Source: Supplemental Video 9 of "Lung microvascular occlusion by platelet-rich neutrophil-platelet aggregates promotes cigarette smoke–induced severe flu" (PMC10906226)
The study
The authors expose wild-type male C57BL/6J mice to cigarette smoke or room air for 4 weeks, then give influenza A virus (PR/8/34 H1N1) or vehicle intranasally. They image the intact left lung of live, anaesthetised, ventilated mice by multiphoton intravital microscopy.

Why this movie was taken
It is a close-up time series from one smoke-exposed, infected mouse at day 4 after infection. Purple (pseudocolour) is injected 70 kDa FITC-dextran, marking the plasma in the lung microcirculation; red is anti-Ly6G, marking neutrophils; green (pseudocolour) is anti-CD49b, marking platelets. Erythrocytes are unlabelled and can appear as dark cells. It is a single cropped 2D field. The white ellipse was drawn by the authors to mark a region to watch. The printed clock runs from 0.0 to 8.2 min in the usable frames. The scale bar length is not stated for the movie; the related figure uses 20 µm bars.

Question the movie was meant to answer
How do the neutrophils, the platelets and the vascular dye behave over several minutes in and around the marked region?

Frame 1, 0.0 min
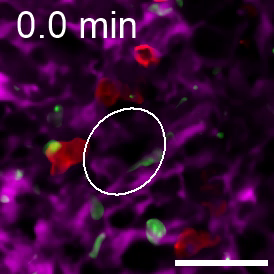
The system is the alveolar capillary bed of a living lung, a dense mesh of vessels around air spaces where only thin endothelium and epithelium separate blood from air. Neutrophils are often wider than these capillaries, so even in healthy lungs they squeeze through and pause, while platelets normally pass freely. Influenza and smoke can each activate endothelium, neutrophils and platelets. The movie asks whether these cells then stick together and obstruct flow, or whether plasma leaks out.

At this moment, dextran-filled plasma outlines a branching but uneven network. The dark gaps could be air spaces, unlabelled erythrocytes or poorly perfused segments. Several Ly6G-positive neutrophils are present: one is compact with a bright surface rim, others are irregular, probably moulded to narrow vessels or crawling. The large neutrophil touching the marked region carries a CD49b-positive body at its far end, suggesting platelet contact, though overlap in depth could mimic it. Other CD49b signals range from platelet-sized specks to larger bodies that may be aggregates or, since NK cells also carry CD49b, other cells.

The marked region still holds plasma: a faint dextran mesh, on average almost as bright as the tissue just around it, surrounds a darker centre. It also contains an elongated CD49b-positive body, with no obvious neutrophil beyond the one at its border. One frame cannot show whether blood is flowing or any cell is arrested.

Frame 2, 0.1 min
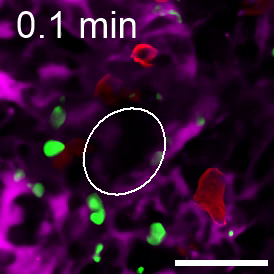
Many of these cells are probably held in place over these few seconds, while the lung moves slightly in depth under the objective. The rim-bright neutrophil and several CD49b-positive bodies keep nearly the same positions, too still for cells carried by brisk flow. By contrast, the neutrophil at the region's border fades in place as its CD49b-positive partner brightens. That opposite change suggests they lie at different depths, so the earlier overlap is weaker evidence for contact, though they could still touch.

The large neutrophil now on the lower right occupies a spot with faint Ly6G before, so it more likely entered focus than travelled there, although a sudden hop from the fading neutrophil below cannot be excluded.

The CD49b body beneath the marked region now resolves into two lobes, fitting a small platelet aggregate already present. The region's faint dextran mesh dims by nearly half within these seconds, and a weak CD49b body remains near its edge. So fast a change, together with the other focus changes, is better explained by depth than by plasma draining; neither obstruction nor leak is established.

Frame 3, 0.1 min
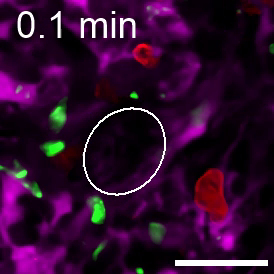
The large neutrophil at lower right is probably retained in its vessel segment: it keeps its place beside dextran-filled capillaries while its outline rounds and its pointed lower corner disappears. Ly6G sits on the cell surface, so the brighter rim and dimmer interior patch now visible suggest a cut through the middle of the cell rather than crawling. Its staying put makes the earlier idea of a sudden hop less likely.

Several larger CD49b-positive bodies left of and beneath the marked region also hold position, consistent with arrested platelet aggregates. Two at far left now look drawn out along the border of a dextran-rich area, perhaps platelets strung along a vessel wall, though a new focal depth could reveal the same shape. Small CD49b specks newly visible within bright plasma nearby may be passing platelets.

The weak CD49b body at the region's edge has nearly vanished, through either flow or defocus. The region remains dextran-poor, with no sign of filling or leak.

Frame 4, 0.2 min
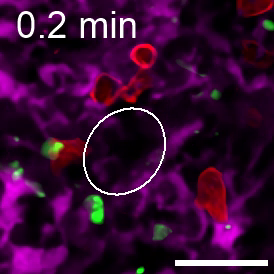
Neutrophils now cluster along two sides of the marked region, most of them probably already lodged there and brought back into focus as the lung shifts. Above the region, the previously faint neutrophil gains a sharp Ly6G rim in the same place. A thin, irregular Ly6G-positive strand beside it reaches toward the rim-bright neutrophil, and could be a cell stretched through a narrow capillary or neighbours in contact.

The neutrophil at the region's left border also reappears where it faded, still overlapping the CD49b body at its far end. This partly restores the case for a lasting neutrophil–platelet contact that I had weakened, although depth overlap remains possible.

The larger CD49b body above that pair has disappeared, by departure or defocus. A thin, tapered CD49b strand to the upper right of the region could be platelets strung along a vessel or one stretched cell; a single scan cannot show whether it is moving, so it is no evidence of flow. Part of the region's dextran mesh returns with the focus.

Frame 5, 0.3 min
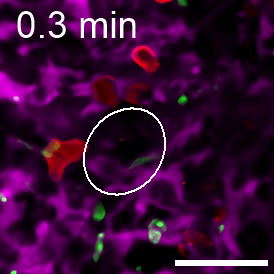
The neutrophil at the left border of the marked region is probably arrested and spread within branching capillaries. As it returns to sharp focus it keeps its place and shows a three-cornered shape, and the CD49b body still overlaps its far end, which modestly strengthens the case for neutrophil–platelet contact.

Inside the region, a slender CD49b-positive body reappears near where one was seen at the start. Its return favours a retained platelet cluster or thin cell moving in and out of focus, so I now doubt that flow removed it.

The large neutrophil at lower right is gone, leaving only faint Ly6G patches lower down. Nearby capillaries have also changed pattern, so a depth shift is at least as likely as release into flow. The CD49b body to its left now shows two lobes overlapping dextran, consistent with an intravascular platelet aggregate bathed in plasma. Dextran still fills little of the region's centre.

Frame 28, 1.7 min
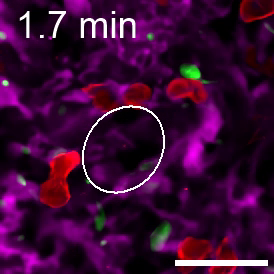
Over this minute and a half some neutrophils stay lodged while others travel, so arrest here is selective. The two neutrophils above the marked region keep their places. The rim-bright cell comes down beside them at 0.5 to 0.8 min, then appears at the head of the row by 1.0 min, about two cell widths from its start, next to a CD49b-positive body. It probably squeezed past and then hopped.

The large neutrophil at lower right returned in place by 0.3 min, so its loss was defocus. It then folds over at 0.7 min and moves down and away, slipping more than half a cell width in a few seconds near 1.0 min and reaching the field edge by 1.7 min. A second neutrophil lies beside it.

The segment to the region's right also fills about threefold with dextran between 0.8 and 1.1 min, just ahead of the rim-bright cell. Two hops and this filling at nearly one moment suggest a brief change in local flow or pressure, though none was measured. The bounded shape favours plasma within a vessel over leak.

The left-border neutrophil lengthens into a waisted dumbbell, as if threading a capillary, while its CD49b partner stays at the upper end. The region keeps its faint dextran mesh around a dark centre.

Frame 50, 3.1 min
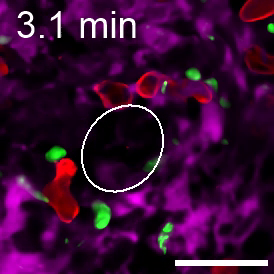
The marked region loses much of its plasma signal in this interval. Its dextran mesh is still bright at 1.9 to 2.1 min, then fades, and by 2.9 to 3.1 min the upper part is almost empty while a patch at its lower edge persists. Compared at the same point of the repeating depth cycle, the signal falls by half or more. Tissue above and to the left also dims, while dextran fills more of the vessels below and to the right. This fits plasma being redistributed between neighbouring capillaries, though flow is not measured and inflating air space or a depth drift could contribute.

The neutrophil at the region's left border is probably slowly crawling or squeezing within the same vessel stretch: its upper end has drawn back and its lower lobe has swung down. The CD49b body at its upper end barely follows, suggesting it is anchored at least partly independently. A second CD49b-positive strand now reaches the cell's opposite flank.

Above the region the neutrophils remain lined up, with the two-lobed cell at the upper end of the bright plasma segment, possibly limiting flow there. At lower right, the travelling neutrophil slides out through the field edge and its neighbour is lost from view. The CD49b bodies beneath and at the edge of the region persist, supporting arrest.

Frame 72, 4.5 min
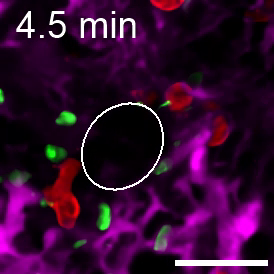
The neutrophils above the marked region have moved on in a row, each about one cell width in the same direction between about 3.1 and 4.1 min, while the CD49b bodies beside them barely moved. This is therefore cell movement and not tissue drift. The leading cell has turned the bend and occupies the stretch that bright plasma filled, with plasma now beyond its front end, so it may be pushing plasma ahead of it or slowly following it.

The row does not seem to share one tube all the way. At 3.3 min dextran outlines two limbs that join in a V: the leader goes down the outer limb, while the second cell now tapers toward the inner one. Both limbs meet in the same bright plasma stem, so two neutrophils converge on one capillary junction. They creep, far slower than free flow.

By contrast, the dumbbell-shaped neutrophil at the left border stays put, still flanked by CD49b signals. The CD49b bodies beneath the region also persist; one appears as a thin, curved sheet, perhaps platelets lining a wall, or another CD49b-positive cell.

Dextran fills still more of the vessels at lower right. In the region only the patch at the lower edge shows plasma when the focal depth brings it in; the rest stays empty, with no sign of leak.

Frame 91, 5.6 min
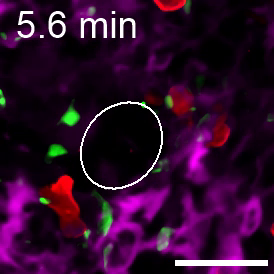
The bodies of the neutrophils above the marked region have stalled, but the second cell is still probing forward. The leader holds its place against the bright plasma segment, its front advancing hardly at all. Over the same minute the second cell stretches a tapering front about half a cell width down the inner limb, toward the junction where the leader also faces. A neutrophil can thus reach into a narrow capillary while its bulk waits behind, and advance comes in bursts. A faint CD49b signal persists where cells and plasma meet, perhaps platelets caught in a slow vessel. Together these fit a partly blocked junction, although flow itself is not measured.

The dumbbell-shaped neutrophil at the left border has crept about half a cell width away from the CD49b body at its upper end, which stayed behind and is now separated by a gap. I therefore doubt that these two were firmly bound. The cell's lower end has lengthened to meet another CD49b signal, so it is probably crawling past anchored platelets.

The CD49b bodies beneath the region persist, but their tapered or sheet-like outlines change with depth, so some could be other CD49b-positive cells. The remaining dextran patch in the region fades further, with no refilling or leak.

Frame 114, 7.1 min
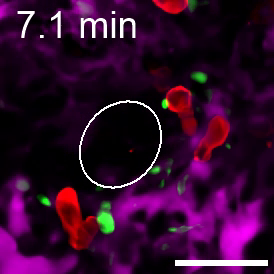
The leading neutrophil above the marked region is on the move again, so its stall was a pause. From about 6 min it pushes a narrow front into the stem that plasma filled, while its broad body follows more slowly, leaving a short, rounded plasma plug ahead. That fits a wide cell deforming to fit a tight capillary and displacing or blocking plasma, though flow is still not measured. The second cell barely moves: its forward extension, already reaching down the inner limb, ends close to the leader's front at the junction. The third cell fades from view, by moving or by depth.

The neutrophil at the region's left border has drawn its upper end down by about half a cell width and bent its lower end into a hook touching the larger CD49b body beneath the region. It is probably turning at a capillary branch; attraction to platelets is possible but unproven. The CD49b body it left behind remains in place.

The region has now lost nearly all its dextran: the patch that lingered at its lower edge has gone. At lower right, dextran fills broader vessel segments, suggesting plasma redistribution with fewer erythrocytes there. It stays within mostly vessel-like borders, and none enters the region.

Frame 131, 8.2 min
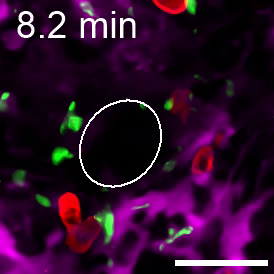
The leading neutrophil is squeezing through a tight point in the capillary above the marked region. A minute ago most of the cell lay behind its narrow front. Now it is a two-lobed body with a waist between, roughly half in front of the tight point and half behind, although the rear lobe is partly out of focus in this last frame. The front has gained only about a third of a cell width and the short plasma plug persists, consistent with slow or blocked flow. The follower keeps its place; its dimming is mostly a depth change.

The two sizeable CD49b bodies along the region's left border have kept their places while the neutrophil beside them withdrew. Their outlines vary with depth but their positions hardly do. Each is about a quarter to a third of a neutrophil's area in section, which favours arrested platelet aggregates over NK cells without excluding them.

The hooked neutrophil has almost paused, still touching or overlapping the CD49b body beneath the region; this association is not proof of adhesion. The region stays nearly empty of dextran at every depth of the lung's cycle: unperfused capillary, vessels packed with erythrocytes and air space all fit, and no leak into it is evident.

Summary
In a lung capillary bed, wide neutrophils must deform to pass, whereas platelets and plasma should pass easily. Here all three became unevenly distributed.

The focal depth cycles about every four frames (16 s), probably breathing sampled slowly, so only frames at the same point of the cycle compare fairly. By 1.0 min the rim-bright neutrophil had moved to the head of the row above the region, and another at lower right was travelling out of the field. Between about 3.1 and 4.1 min three neutrophils advanced one cell width. They paused, while the second extended its front, and from about 6 min the leader squeezed toward a plasma plug; at 8.2 min it was about halfway through.

The left-border neutrophil also moved in bursts: its upper edge withdrew from about 0.8 to 2.8 min, held until about 5 min, then withdrew again until about 7.5 min. The CD49b bodies beside it were there from the first seconds and barely shifted. Many CD49b bodies were probably retained platelet aggregates; others have seen more and larger ones in influenza-infected lungs with the same marker (PMC8632260).

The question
Partly answered. Neutrophils around the region creep and pause, and CD49b bodies persist beside them, though firm neutrophil–platelet binding is not shown. Slow passage alone is not abnormal: most neutrophils also linger in mouse lungs without infection, whose capillaries are under 5 µm wide (PMC12126238).

The region lost its plasma signal. Its faint mesh, at first almost as bright as its surroundings, began to fade after about 2.1 min. The upper part was nearly empty by 3 min and the last patch was gone by 7 min, a roughly fivefold fall. Tissue above and to the left dimmed too, while dextran about doubled at lower right, so this is not simple bleaching. The loss appears at every point of the depth cycle, which weakens a small focus shift as the cause; a larger drift or an expanding air space remains possible. It fits plasma redistributed away from cell-crowded vessels. Flow was not measured, causation is untested, and no leak into the region is evident.

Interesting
1. Plasma does not visibly refill the path vacated by the left-border neutrophil, but neighbouring vessels there darkened as well. The neutrophil is therefore unlikely to be the only cause. Capillaries may be blocked upstream, collapsed or packed with erythrocytes. Labelled erythrocytes, an endothelial marker and fast z-stacks would test this.

2. Two neutrophils converge on one capillary junction. At 3.3 min dextran outlines two limbs joining in a V; the leader takes one and the second cell reaches down the other. The leader may act as a leaky piston, driven by blood pressure or its own crawling. I am moderately sure of the junction. Tracking flowing beads, with and without blocking neutrophil integrins, could separate these drives.

3. Some CD49b bodies near the left border are tapered and changeable while staying in place. NK cells also carry CD49b, but in mouse liver they were rare, much larger than a platelet and fainter (PMC3176312). These bodies are bright and well under neutrophil size, so aggregates are more likely. Adding CD41 and NK1.1 labels would identify them, and platelet depletion would test whether they contribute to dextran loss.

